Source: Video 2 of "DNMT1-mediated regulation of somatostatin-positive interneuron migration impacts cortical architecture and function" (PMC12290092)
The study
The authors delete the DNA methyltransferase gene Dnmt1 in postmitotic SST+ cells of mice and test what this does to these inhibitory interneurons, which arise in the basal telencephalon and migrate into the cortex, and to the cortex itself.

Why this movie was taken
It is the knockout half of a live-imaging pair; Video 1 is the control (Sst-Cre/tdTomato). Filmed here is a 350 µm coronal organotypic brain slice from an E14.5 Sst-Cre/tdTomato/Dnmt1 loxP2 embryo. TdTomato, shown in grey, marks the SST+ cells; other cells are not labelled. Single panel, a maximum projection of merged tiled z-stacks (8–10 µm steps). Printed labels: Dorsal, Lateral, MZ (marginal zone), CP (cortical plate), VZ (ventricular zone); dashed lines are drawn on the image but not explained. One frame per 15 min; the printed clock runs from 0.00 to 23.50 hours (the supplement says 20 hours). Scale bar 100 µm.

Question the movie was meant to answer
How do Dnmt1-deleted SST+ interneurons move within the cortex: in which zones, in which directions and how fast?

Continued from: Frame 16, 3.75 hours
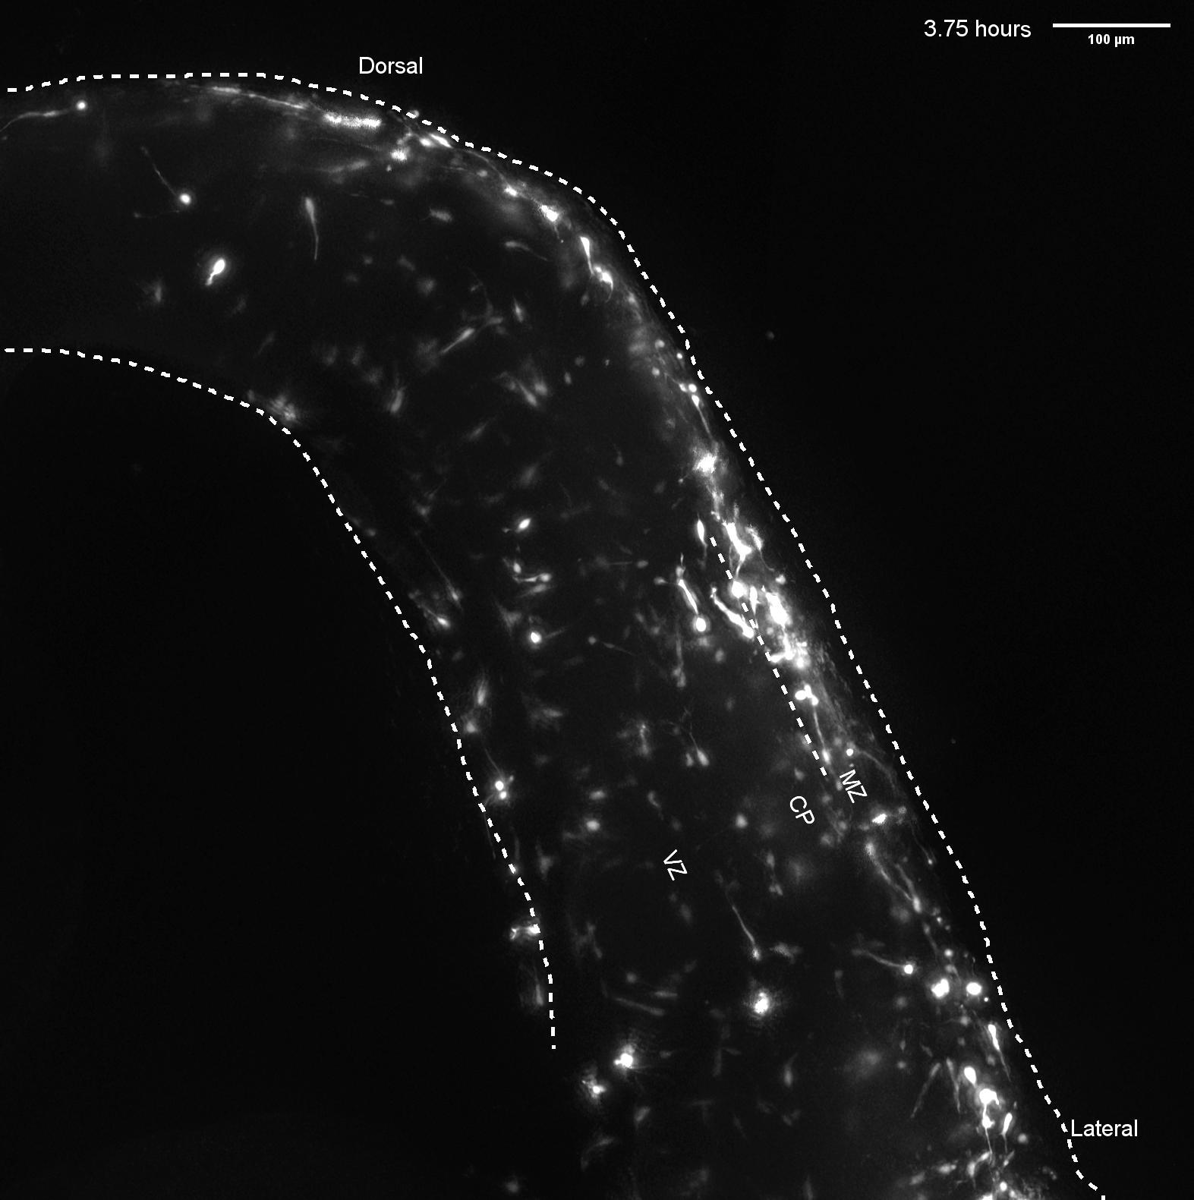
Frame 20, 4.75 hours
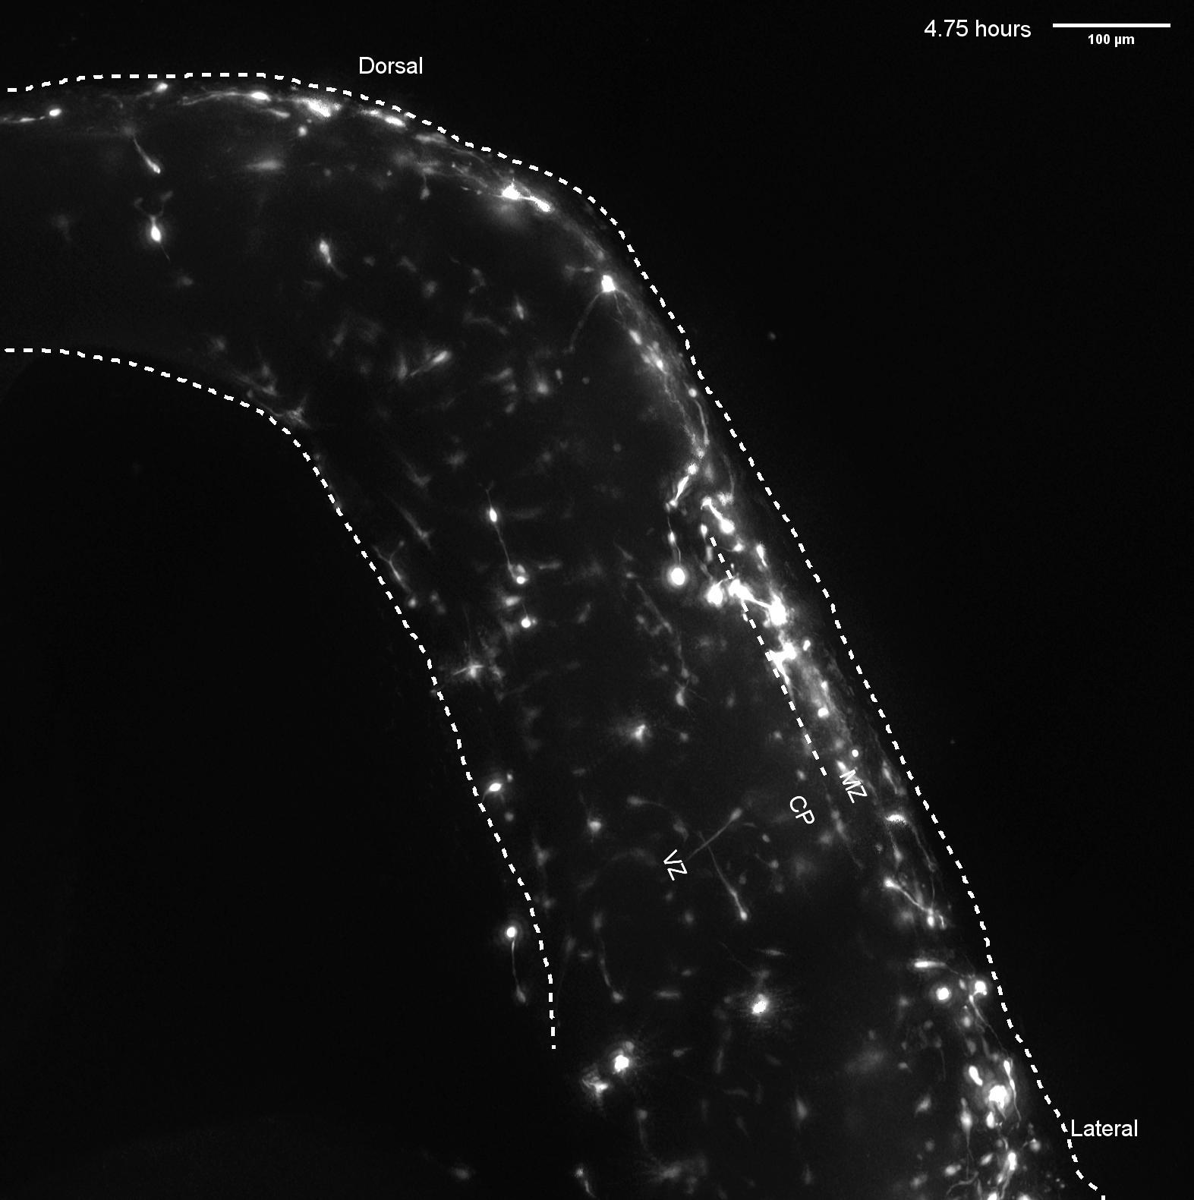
More knockout SST+ interneurons leave the MZ, but leaving does not commit them to radial descent. The first cluster cell follows its dorsally pointing process about 45 µm through the CP, most of it in one quarter-hour, then slows; it is now travelling nearly parallel to the pia. The second pulls its soma about 35 µm across the border early on, then stalls. At the cluster's dorsal edge, another cell sends a branched process into the CP and its bright body appears to follow. Farther dorsally, an MZ soma stays put while growing a long inward process.

Other headings prove reversible. The far-lateral cell withdraws its inward process and edges back, so its inward step was provisional. In the dorsal wall, the formerly inward-moving cell also swings medially and toward the pia, by about 60 µm, fastest at the end, behind a newly branched process; its neighbour climbs about 35 µm along its pia-directed process. This fits repeated branch selection, which control interneurons may also show.

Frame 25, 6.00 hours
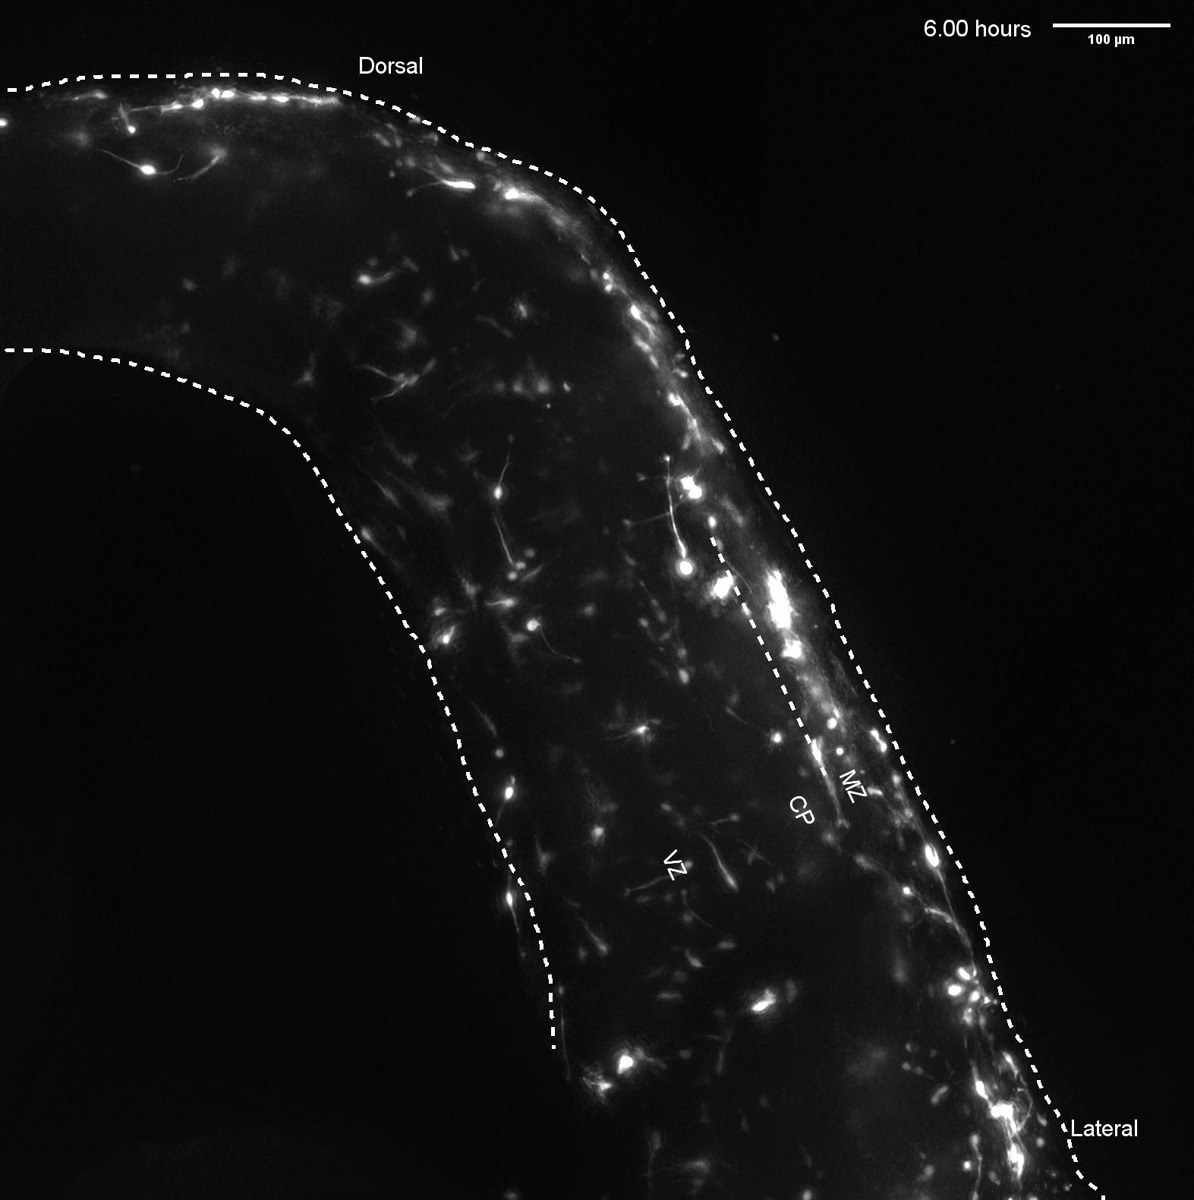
The knockout SST+ interneurons keep alternating between exploring and moving, and leaving the MZ is reversible. In the dorsal wall, one cell climbs back about 35 µm to the MZ's inner edge. The cell deeper to it rises about 50 µm, mostly early in the interval, then stalls and grows long tangential processes. Farther laterally, the MZ cell that had probed inward withdraws its process without clearly moving its soma, so that probe did not commit it.

At the cluster, the first emigrant's soma barely moves while its dorsal process lengthens by 30–40 µm, consistent with a pause to sample a new route. By 6 hours a thin, ventricle-directed process also crosses it; this probably belongs to the bright cell that had entered from the cluster's dorsal edge, still waiting near the MZ. The cluster's dorsal chain thins as its core compacts, and probably one cell streams laterally along the MZ/CP border at roughly 70 µm/h behind a long process. Meanwhile, a dorsal MZ cell moves medially about 45 µm.

Near the ventricle, one cell sends a process to the surface, brings its soma there, then turns dorsally. Controls must show whether such frequent redirection is unusual.

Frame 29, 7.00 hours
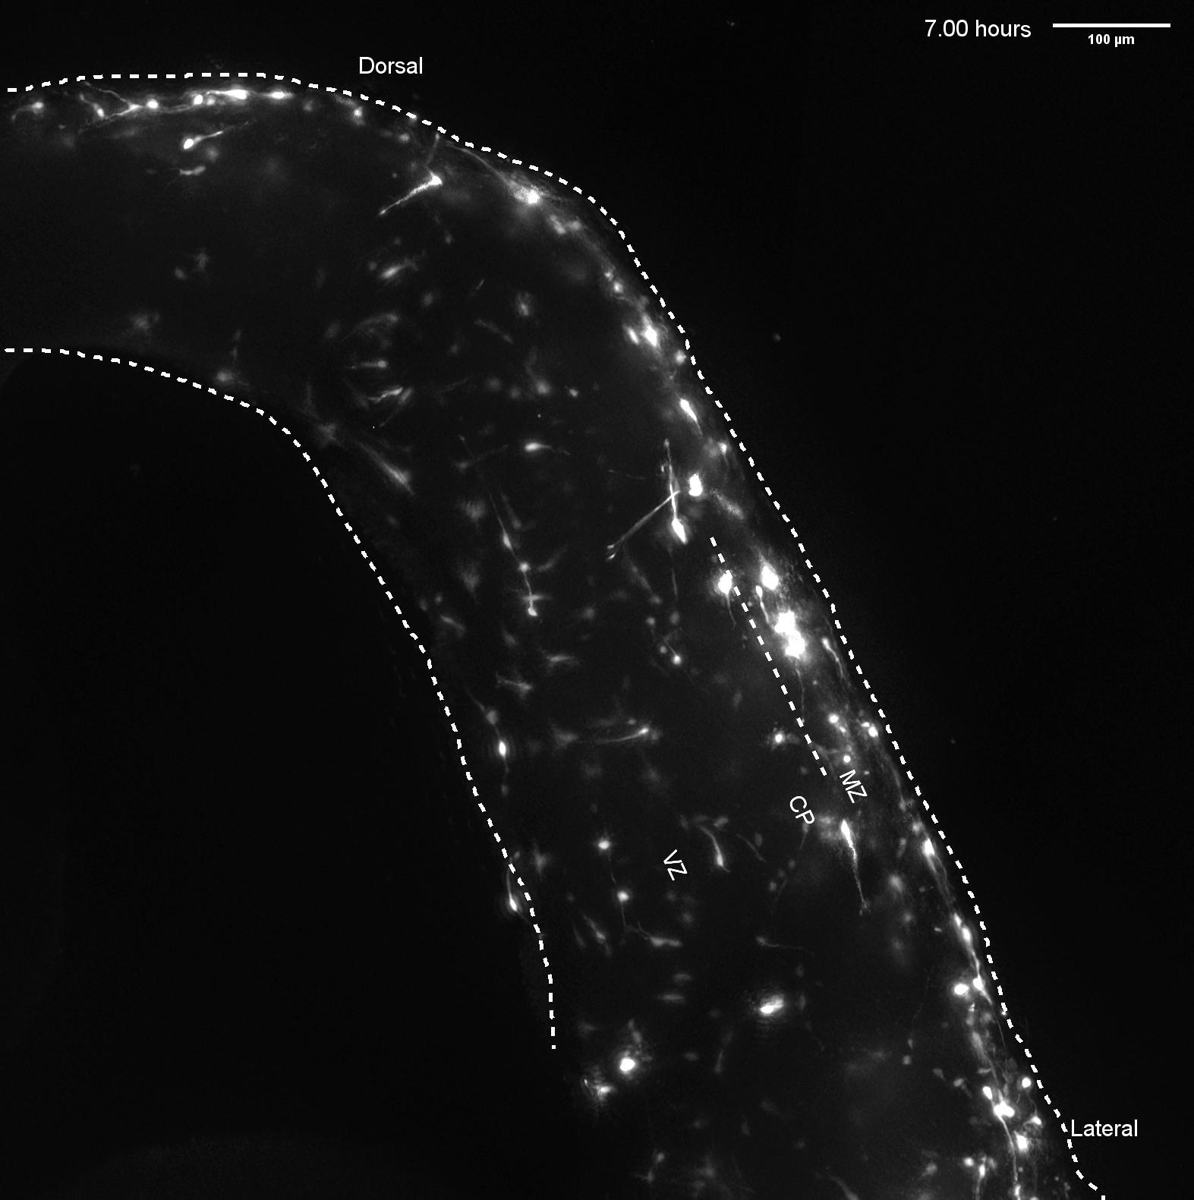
Two emigrants beside the cluster now prepare opposite routes, with their processes crossed in the CP. The first advances about 30 µm dorsally in small steps along its dorsal process. The second, a bright soma at the MZ's inner edge, stays put while its ventricle-directed process thickens, lengthens by about 30 µm and forks at its tip; a finer inward branch nearby fades. The second cell has thus laid down its path before its nucleus moves, so two neighbours leaving the same place can choose different headings.

Elsewhere, tangential travel continues. The cell at the MZ/CP border, previously only probable, clearly streams laterally at about 65–70 µm/h, with its leading process keeping ahead of the soma. Two adjacent ventricular-surface cells move dorsally together, by about 35 and 30 µm. The dense cluster loosens: one bright body separates dorsally, and processes emerge on its deep side.

A dorsal MZ cell shifts about 25 µm medially and carries a forward process inward, probably beginning another exit. The deeper dorsal cell ends its stall, moving about 40 µm laterally and pialward. Dnmt1-deleted cells therefore retain both steady and exploratory migration, but their relative frequency needs the control.

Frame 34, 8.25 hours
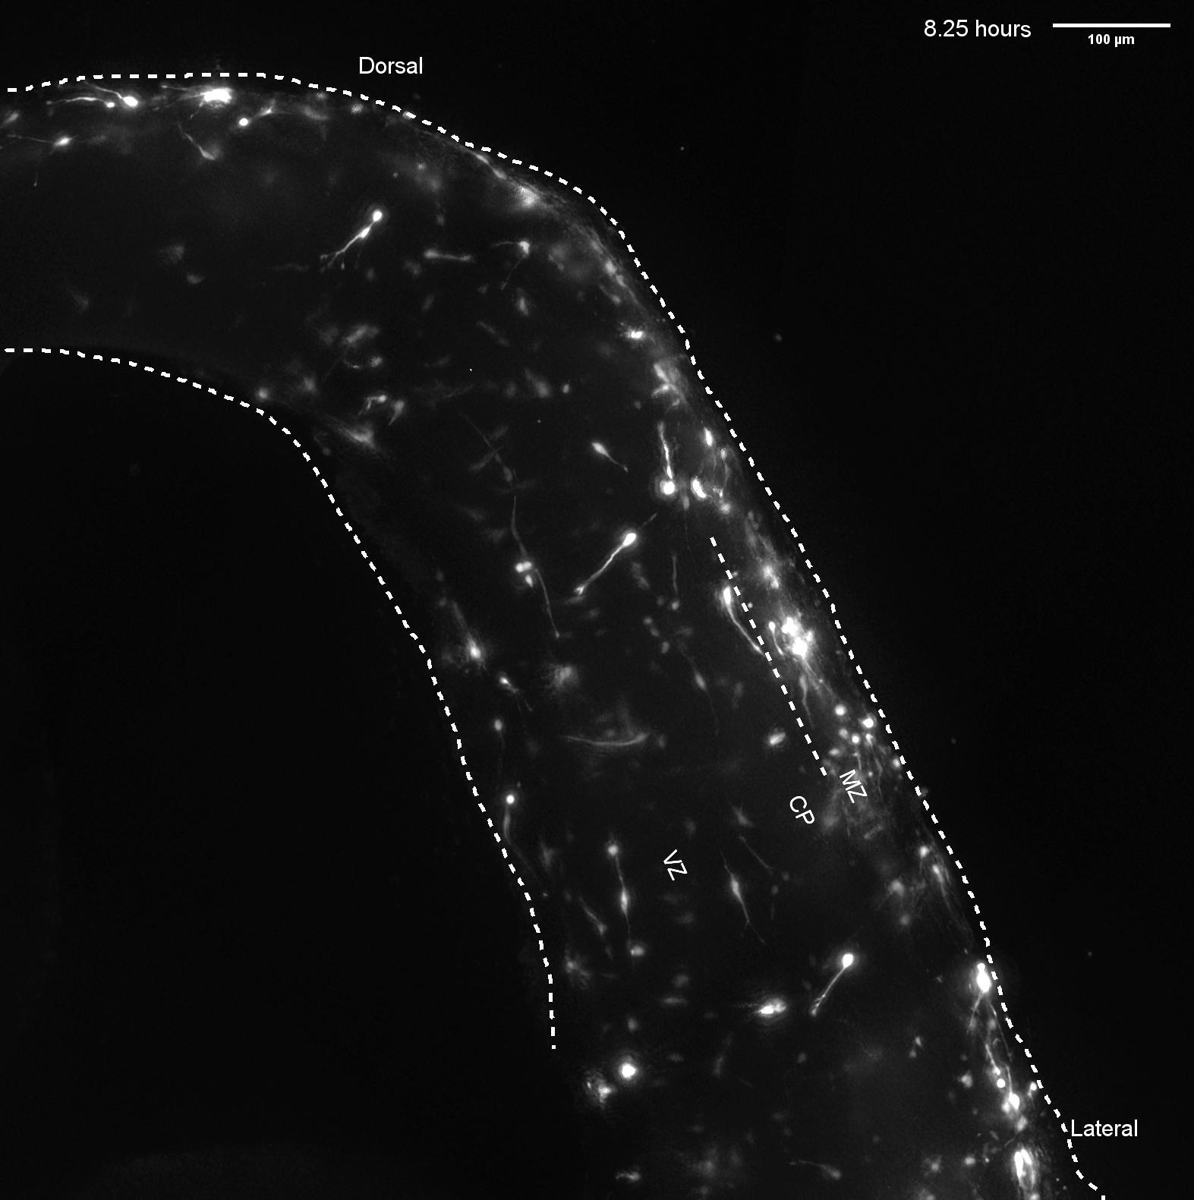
Knockout SST+ interneurons leave the marginal region toward the ventricle at three separate sites, each by soma following process. Where the two emigrants' processes cross, the second cell's soma probably slips through and travels down its ventricle-directed process at roughly 60 µm/h, while the first remains at the base of its dorsal process. In the dorsal wall, the cell that had aimed its process inward from the MZ follows it about 60 µm, then pauses as the tip branches.

The lateral streamer at the MZ/CP border averages about 90 µm/h, including a jump of nearly 50 µm in one quarter-hour. Its process curves inward before that jump and the soma then heads into the wall, so steering precedes nucleokinesis.

Other cells go the opposite way. The deep dorsal cell keeps its lateral and pialward course for another 50 µm and regains the MZ's inner edge. A ventricular-surface cell that had moved dorsally backtracks laterally by about 45 µm. At the cluster, one soma barely shifts but extends a long lateral process along the border. The dorsolateral MZ dims, which could reflect focus rather than cell departure.

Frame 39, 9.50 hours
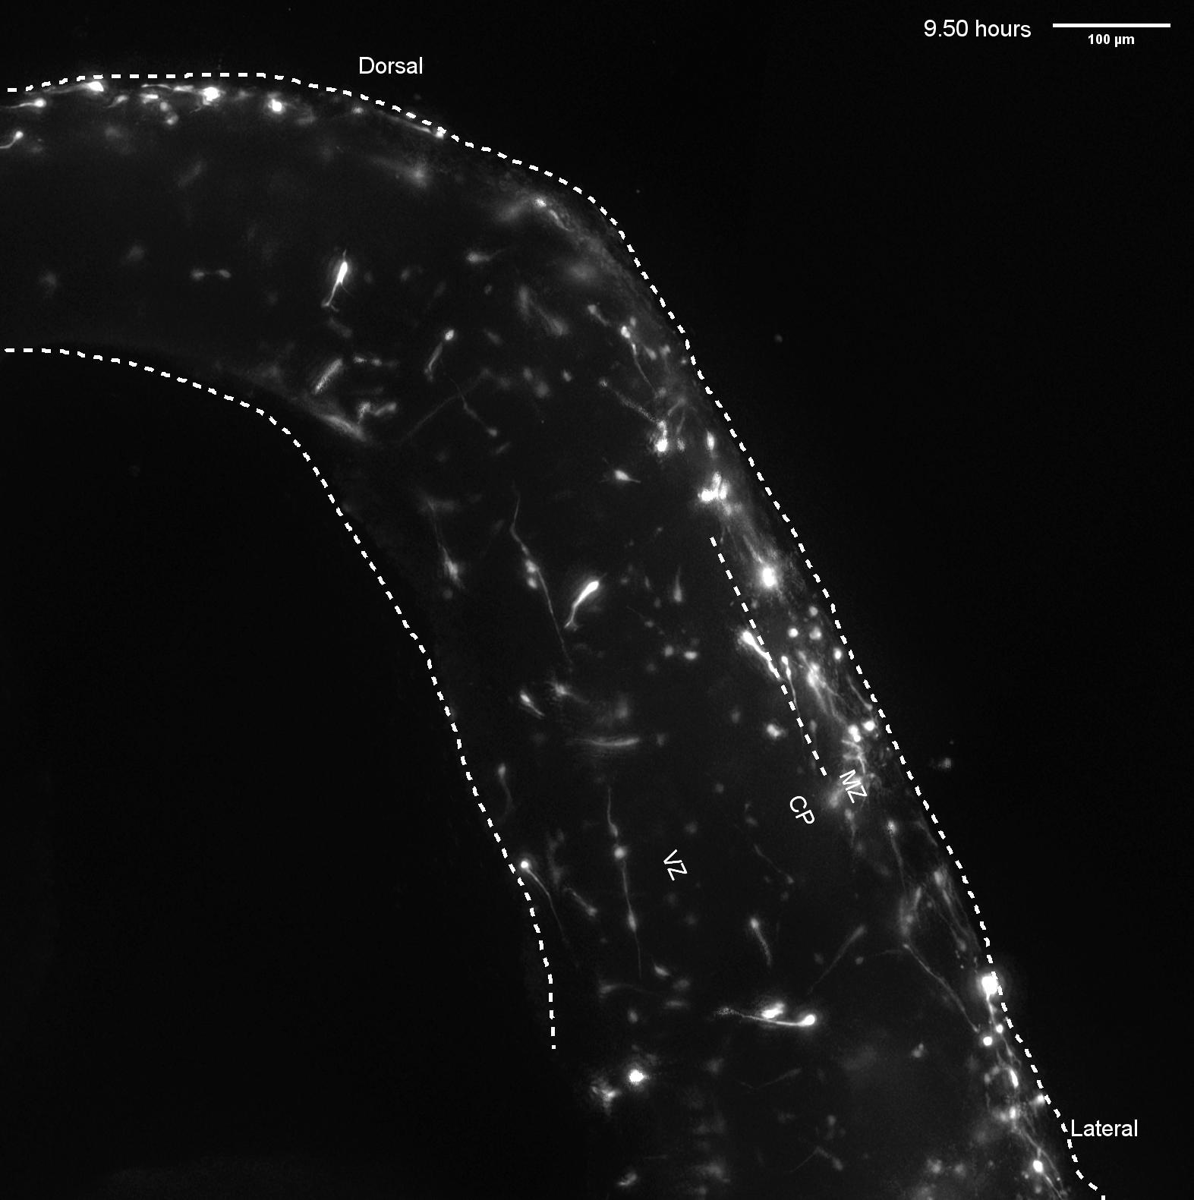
The knockout interneurons still travel in bursts, with the leading process committing first and the soma catching up later. The lateral streamer shows this best. For about 45 minutes it grows its process toward the ventricle while the soma hardly moves, then the soma jumps about 35 µm in one quarter-hour, now deep in the wall. A dorsal-wall cell covers roughly 95 µm inward and medially (about 75 µm/h), in two leaps separated by a pause. Cytoskeletal pulling on the nucleus probably sets this rhythm, but it is not visible here.

The ventricle-bound emigrant slows to about 40 µm/h and its process shortens. The soma at the base of the dorsal process advances about 35 µm, stalls, and ends beside a long oblique process. Tangential routes persist: the cell beside the cluster follows its lateral process along the MZ/CP border at about 30 µm/h, and a ventricular-surface cell goes about 55 µm laterally.

The dense cluster resolves into separate somata, suggesting dispersal, though the abruptness could partly reflect focus. Far laterally, a branched process crosses inward from the MZ; no soma clearly follows.

